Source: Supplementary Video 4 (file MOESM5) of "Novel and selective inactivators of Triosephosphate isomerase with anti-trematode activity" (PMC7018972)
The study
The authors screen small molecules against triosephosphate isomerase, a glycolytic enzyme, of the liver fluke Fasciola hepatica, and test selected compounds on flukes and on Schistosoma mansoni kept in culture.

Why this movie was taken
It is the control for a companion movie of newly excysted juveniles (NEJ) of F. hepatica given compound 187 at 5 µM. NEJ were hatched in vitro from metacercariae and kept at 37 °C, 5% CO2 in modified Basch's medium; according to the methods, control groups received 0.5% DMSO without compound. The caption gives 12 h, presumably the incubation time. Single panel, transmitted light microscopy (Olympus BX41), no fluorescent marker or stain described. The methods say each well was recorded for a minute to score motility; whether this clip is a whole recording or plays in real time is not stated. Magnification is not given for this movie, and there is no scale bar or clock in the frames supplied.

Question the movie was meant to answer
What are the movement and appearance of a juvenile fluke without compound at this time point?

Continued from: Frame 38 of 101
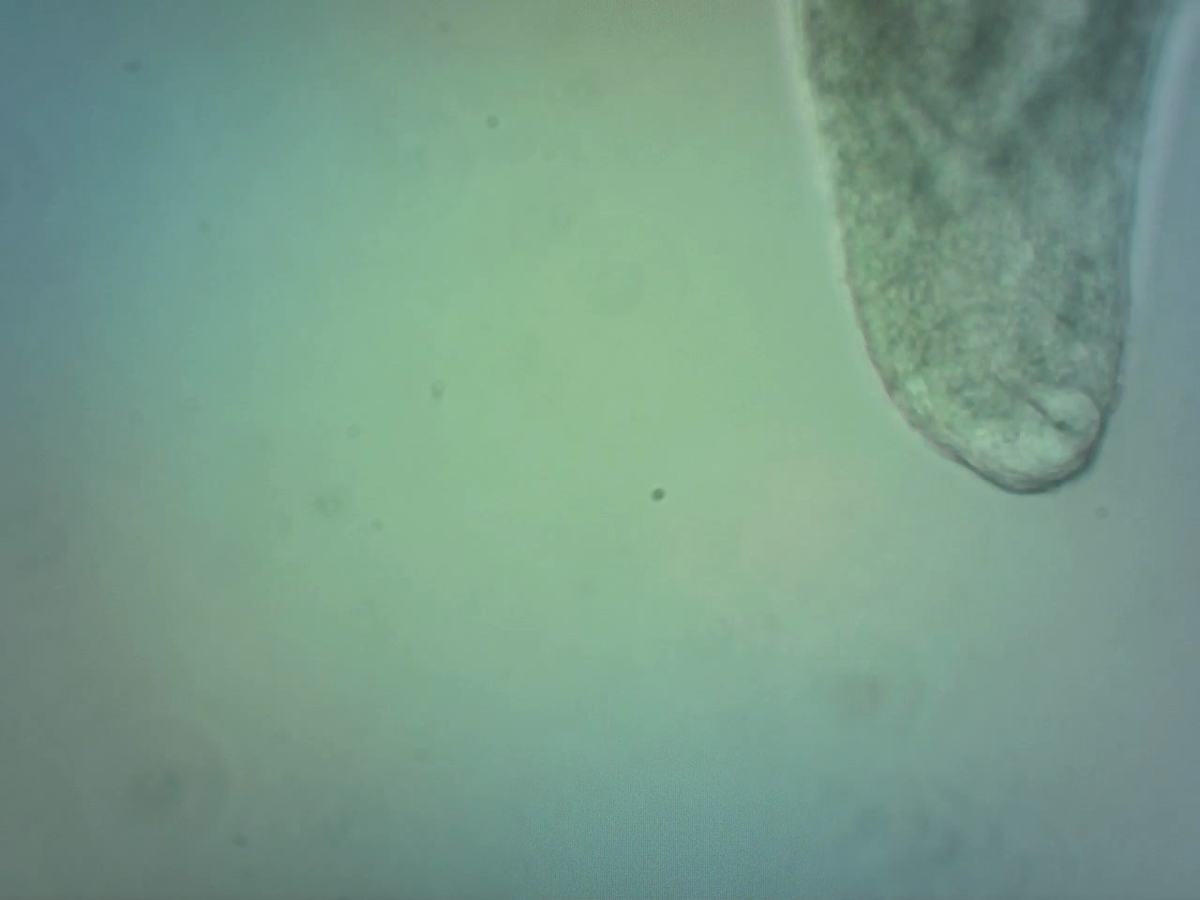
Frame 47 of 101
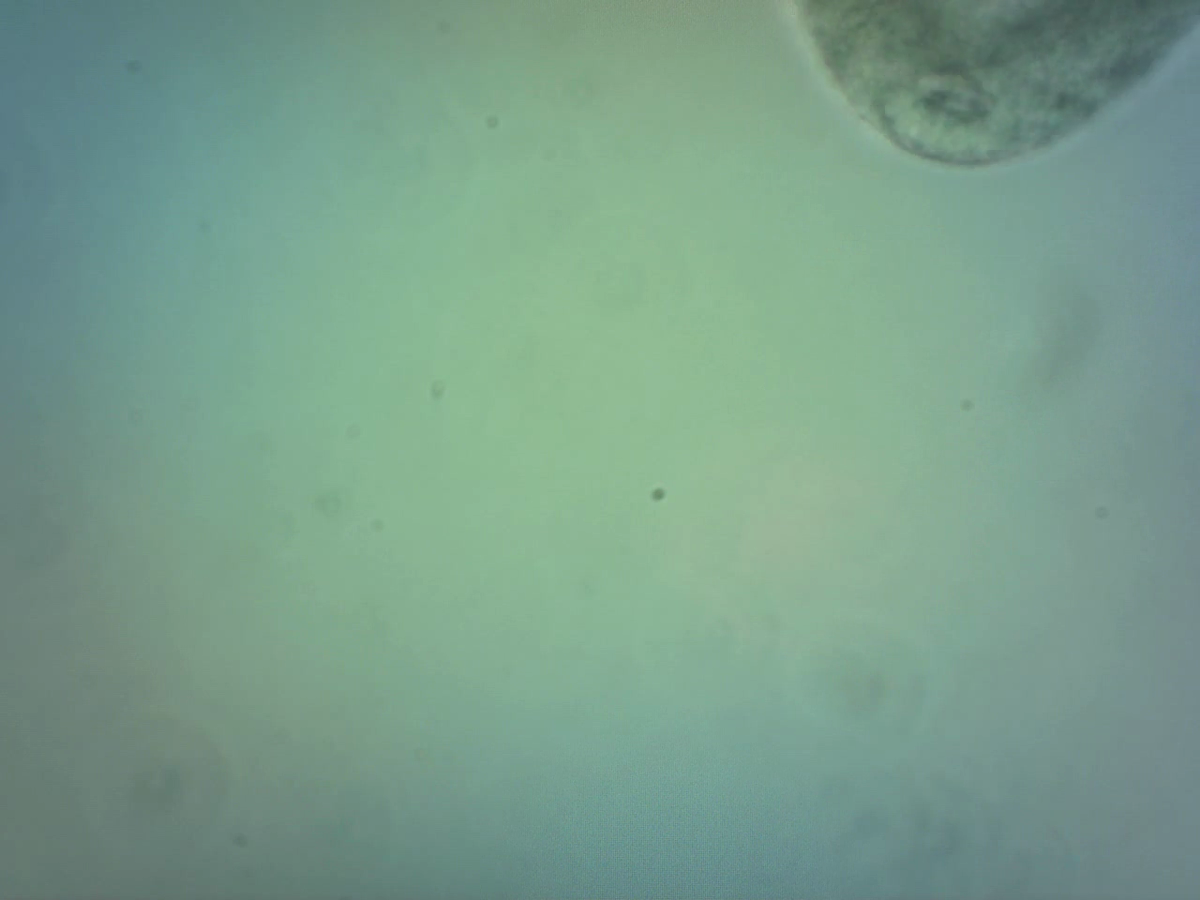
The juvenile ends its second reach and withdraws again, completing another cycle and showing that its longitudinal and circular muscles still alternate. The tip first blunts and draws back slightly, then holds position while the head broadens. The forebody then collapses into a wide bulb and retreats past the stationary specks until only its end remains in view. As in the first withdrawal, circular fibres at the tip probably relax before strong longitudinal shortening drives tissue sideways, although shortening of the hidden body could add to the late retreat.

The oral sucker's oblique crease opens into a dark slit, then a broader oval near the midline. The crease was therefore probably the folded sucker opening, and this is better evidence that the sucker's own muscle reshapes it, with some head turning. During retraction the opening narrows and lies off-centre, consistent with renewed tilt or uneven shortening. The tegument's visible outline stays unbroken.

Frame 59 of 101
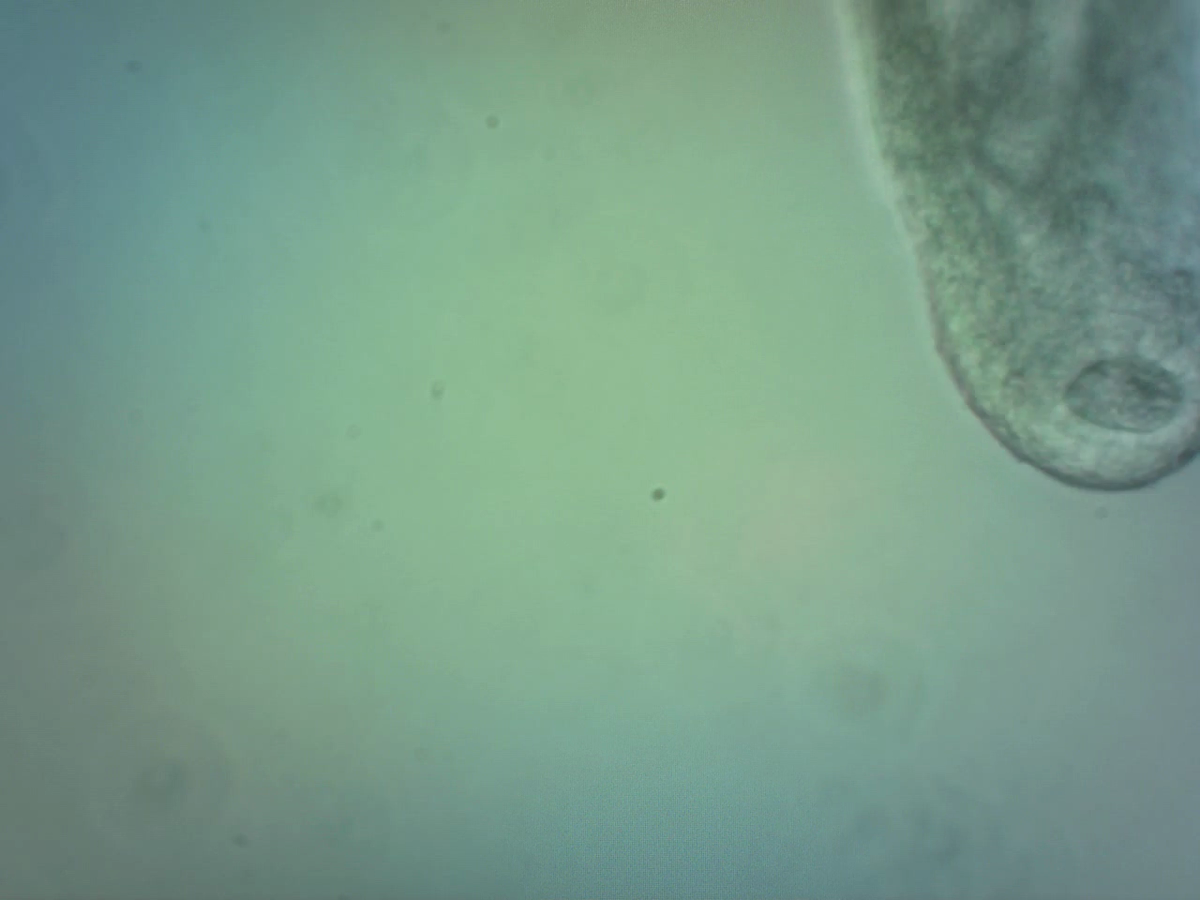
The juvenile makes a third reach, but this time it adds a strong sideways bend, as if scanning for a new direction. While the head is still fully drawn in, the oral sucker's outline spreads into a wide, rimmed oval, then shrinks to a small opening as the tip narrows around it with little advance. The sucker's muscle has probably relaxed and tightened, or surrounding circular muscle squeezed it, although tilt contributes. The forebody then pushes out rapidly, probably by circular squeezing as longitudinal fibres relax. The repeated order supports tip-first narrowing as a regular part of the cycle.

The extended forebody curves until one flank is concave and the tip leaves view. Longitudinal muscle is probably shortening that flank while the opposite side lengthens, much clearer evidence of independent control of the two sides than the earlier leans. The head next swings back and broadens into a blunt dome without much retreat, consistent with the bend relaxing or the opposite flank contracting, and with circular tone easing at the tip.

The oral sucker reappears as a wide, sharply rimmed oval, so its cup has probably opened or tilted toward the viewer; attachment is not shown. The visible tegument remains continuous through the bend.

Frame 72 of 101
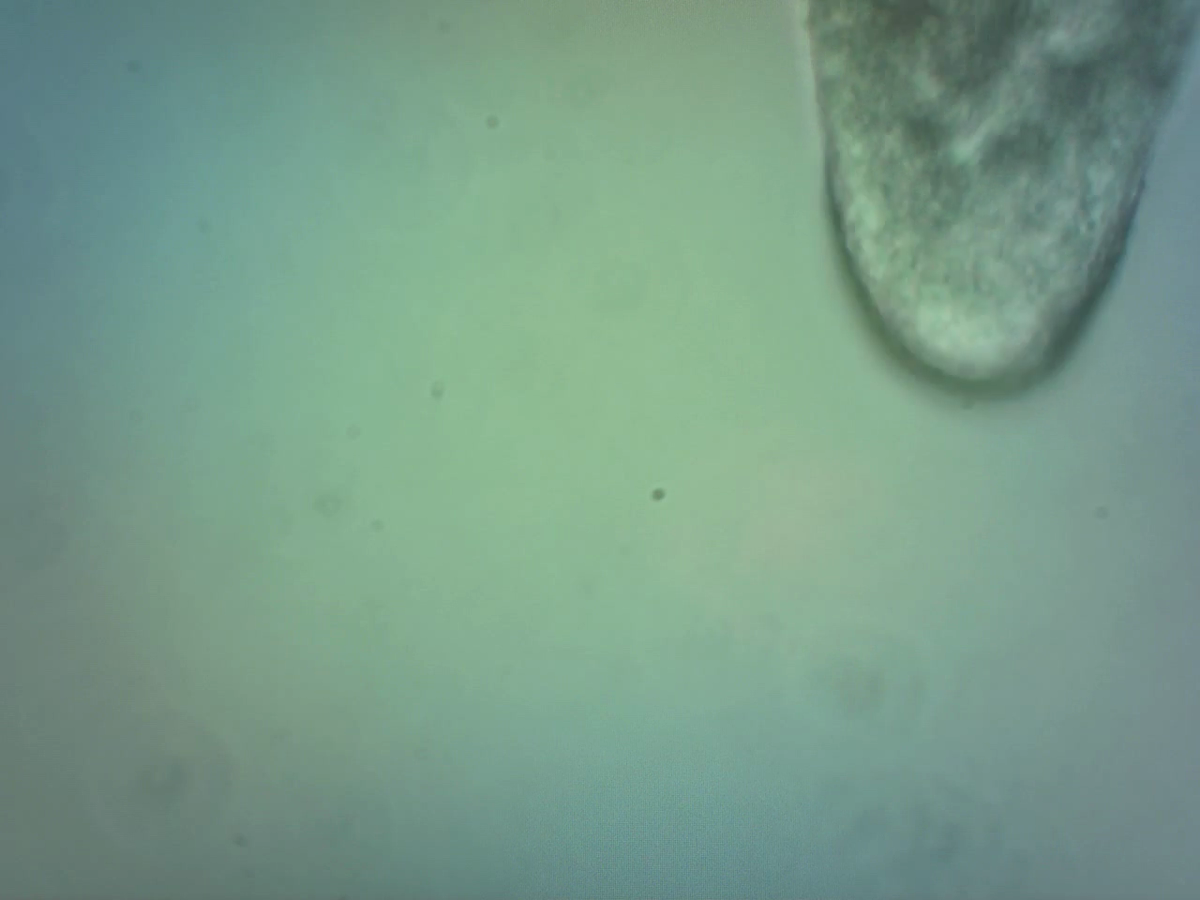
The juvenile ends its third reach, withdraws fully and starts a fourth, so its muscles continue to cycle without an obvious loss of vigour up to this point. The head draws back as it widens, then retreats faster as its flanks spread into a broad dome, consistent with strong longitudinal shortening. It halts near full withdrawal; the tip then tightens into a small knob with little advance before the forebody pushes out rapidly, again fitting tip-first circular contraction.

The oral sucker's oval turns pale and irregular, then opens into a wide, rimmed oval while the head is still being pulled in, so withdrawal does not always close it. At full withdrawal it becomes a dark crescent with a pale spot behind, the arrangement seen in the first withdrawn head, where the pale part could be pharynx or rear lip. An oblique crease returns when the tip narrows, which ties this folding to the start of a reach and probably reflects squeezing of the sucker by the surrounding muscle or its own.

In the new reach the knob gives way to a wide, smooth tip, and the sucker is hidden. The head has probably tilted or moved in depth, since its edge is now blurred and dark; the outline stays continuous.

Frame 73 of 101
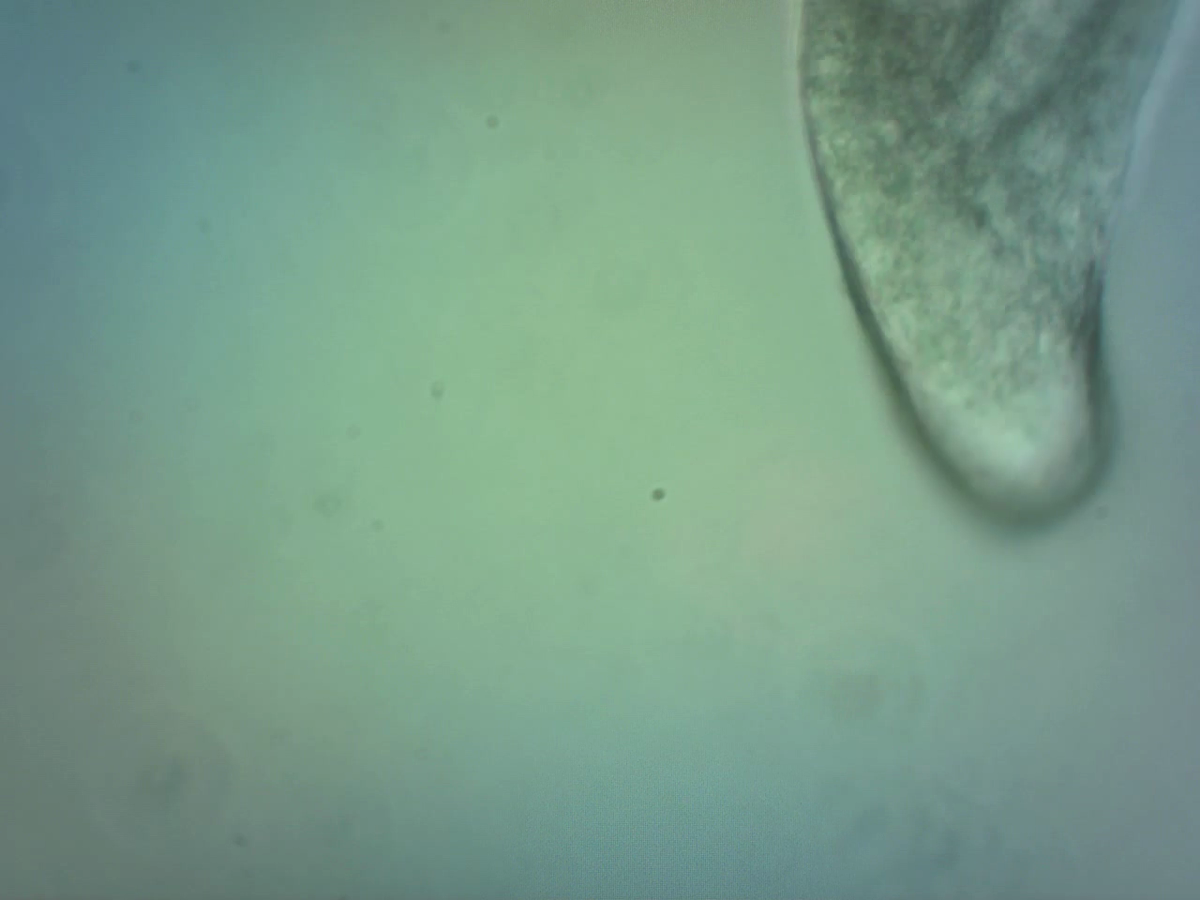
The juvenile carries its fourth reach forward while starting to bend, so elongation and steering overlap. The tip moves well past the stationary specks, lengthening the part in view by roughly a third, and the head narrows behind it. This fits circular squeezing with longitudinal fibres yielding. The body at the edge of view stays about as wide, however, so narrowing of the visible part alone cannot account for the reach; more forebody has probably moved into view, driven by elongation or pushing of the hidden body.

One flank becomes concave behind the tip while the other runs in a long slope, and the tip swings toward the concave side. Longitudinal fibres there are probably holding or shortening as the opposite flank lengthens, again suggesting separate control of the two sides. Short dark lines at the inner bend may be tegument buckling under compression. The oral sucker remains hidden and the tip out of focus, so the head is probably still tilted or raised in depth.

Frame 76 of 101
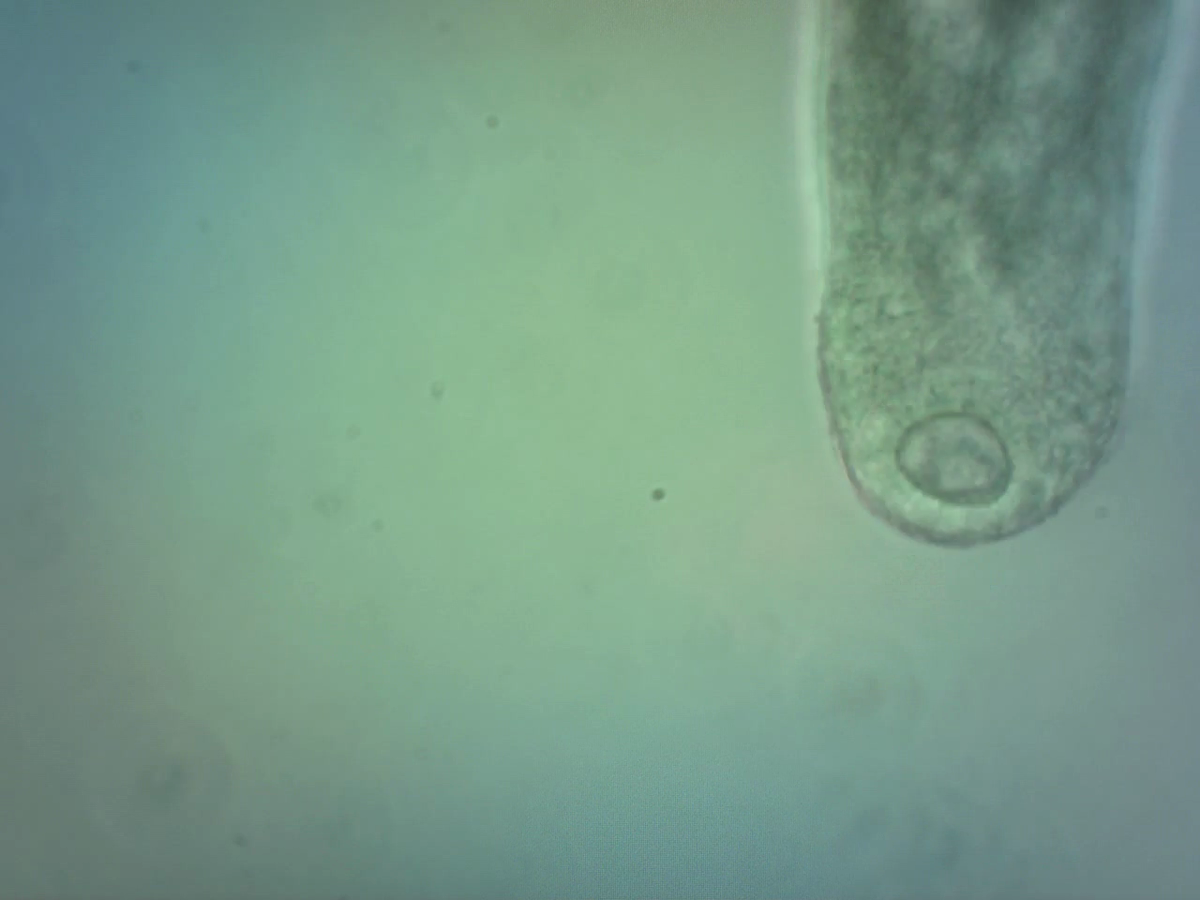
The juvenile completes its fourth reach by straightening the bend, then begins to withdraw. The concave flank fills out and the tip swings toward the other side while pushing farther past the stationary specks. Longitudinal fibres on the concave flank are probably relaxing as the opposite flank takes up tension, with circular muscle still holding the head narrow. The tip then retreats about as far as it had just advanced and the head widens by nearly a third, as at the end of earlier reaches, consistent with longitudinal shortening and yielding circular fibres.

The oral sucker returns as a sharply rimmed oval, supporting the idea that head tilt or depth had hidden it. It keeps its distance from the tip, but its long axis turns from oblique to nearly crosswise as the head broadens, so surrounding tissue may be reshaping it, along with its own muscle or some roll. Fine roughness along the now sharp, continuous margin again suggests tegumental spines.

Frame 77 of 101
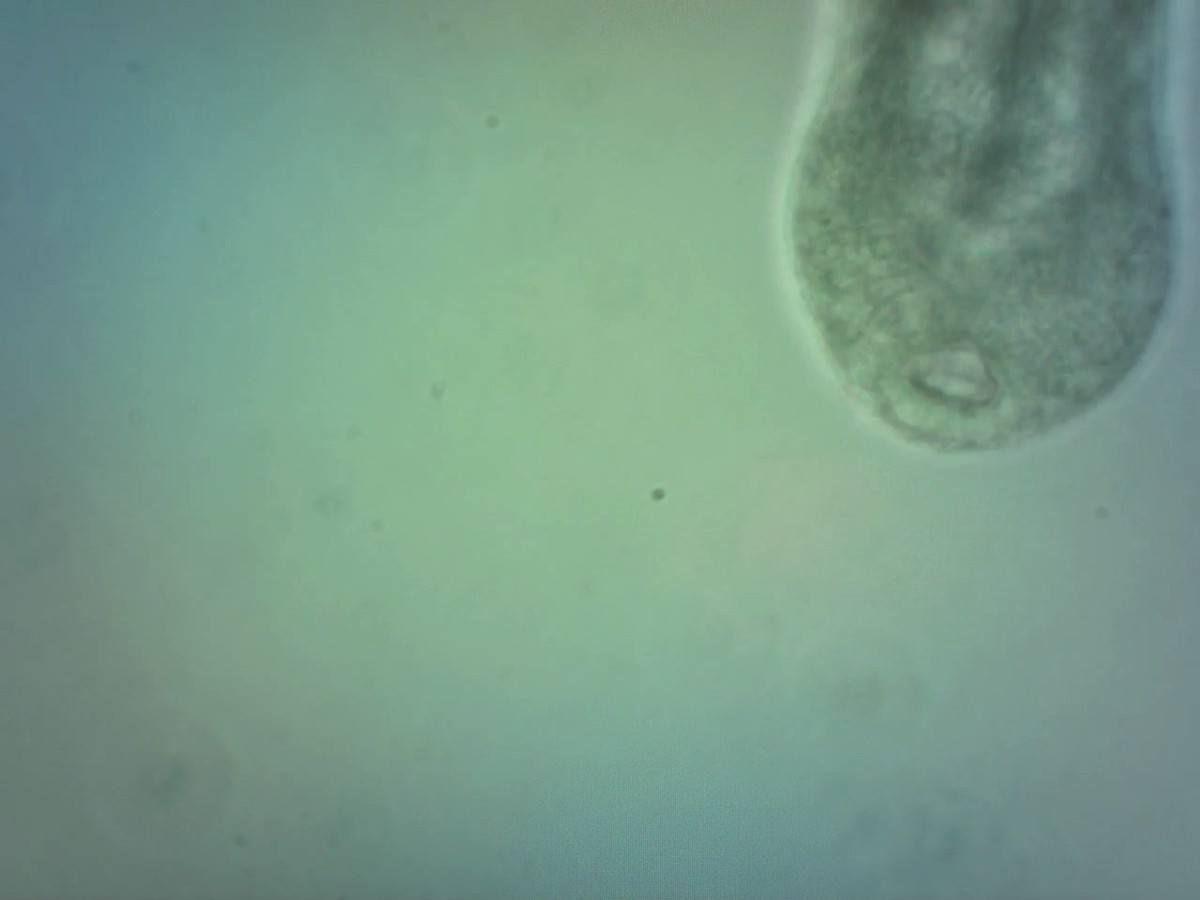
The juvenile drives its fourth withdrawal into the fast phase, shortening the forebody into a bulb. The tip retreats past the stationary specks by about a third of the head's previous width, while the region behind the oral sucker widens by about a quarter. Most of the bulging lies there rather than at the tip, and the body farther back stays about as wide. Longitudinal muscle is probably shortening the forebody where circular fibres yield, with circular tone still holding the neck.

The oral sucker closes down as it rides back: its smooth oval becomes a smaller, angular opening, with a curved fold between it and the tip. Some earlier withdrawals narrowed it and others left it wide, so the sucker's own muscle or compression by surrounding tissue may contribute, though tilt and a focus shift could exaggerate this. Fine creases beside it suggest the body surface wrinkling as it shortens. The dark midline between pale bands returns, consistent with the forked gut, and the outline remains unbroken.

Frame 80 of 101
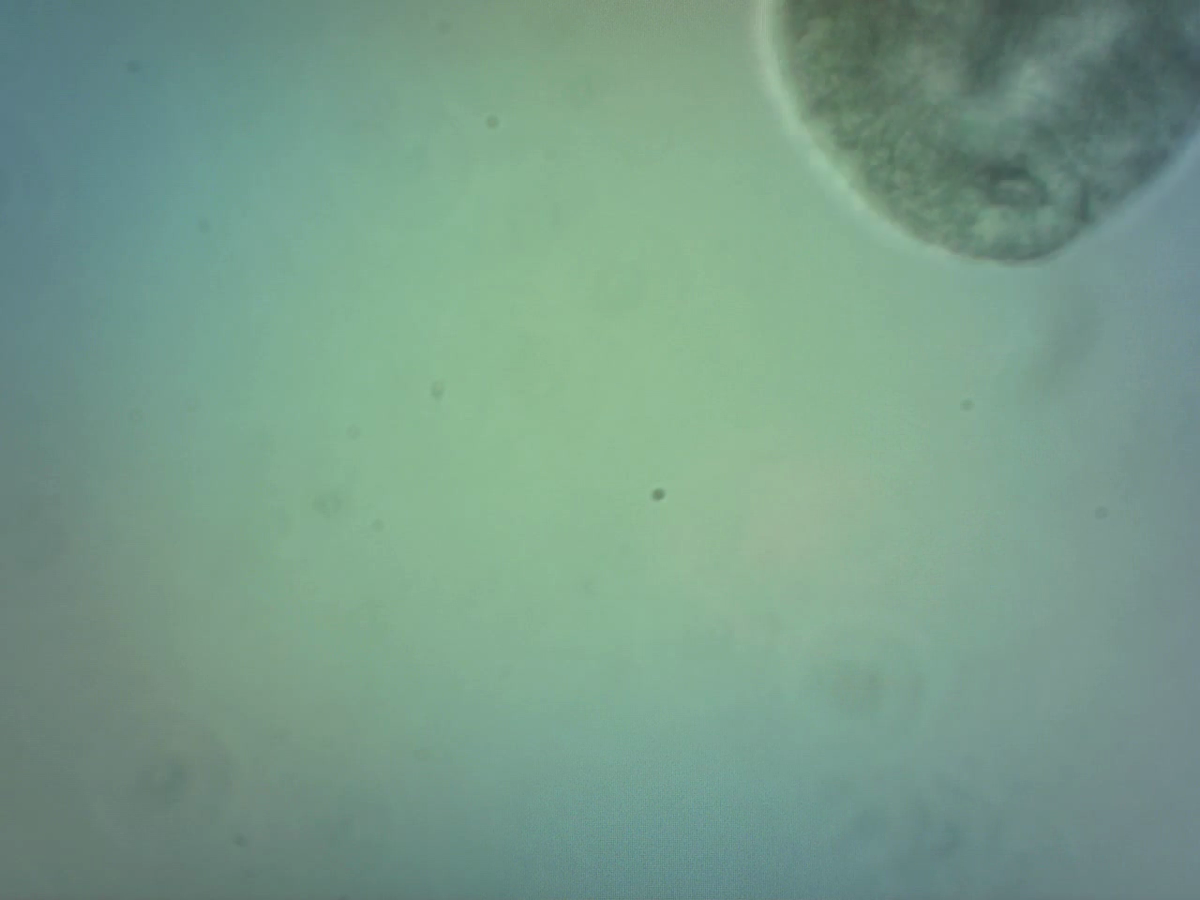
The juvenile nears full withdrawal in its fourth cycle. Its tip retreats past the stationary specks by about half the head's earlier width, in two similar steps. The head broadens into a dome until one flank leaves view, consistent with longitudinal muscle shortening the forebody as circular fibres yield, while the hidden body may also be pulling. The tip drifts toward one flank and the pale bands slant, suggesting uneven shortening or slight roll.

The oral sucker keeps its distance from the tip while its opening shrinks to a small, dark slit, continuing the closure seen earlier, although softer focus adds to the effect. By the end a crease and small notch on one side set off the tip. Circular tone there is perhaps rising again, as before earlier reaches, while the head is still retreating, so the two phases may overlap. No new extension is visible yet. The visible tegument remains continuous.

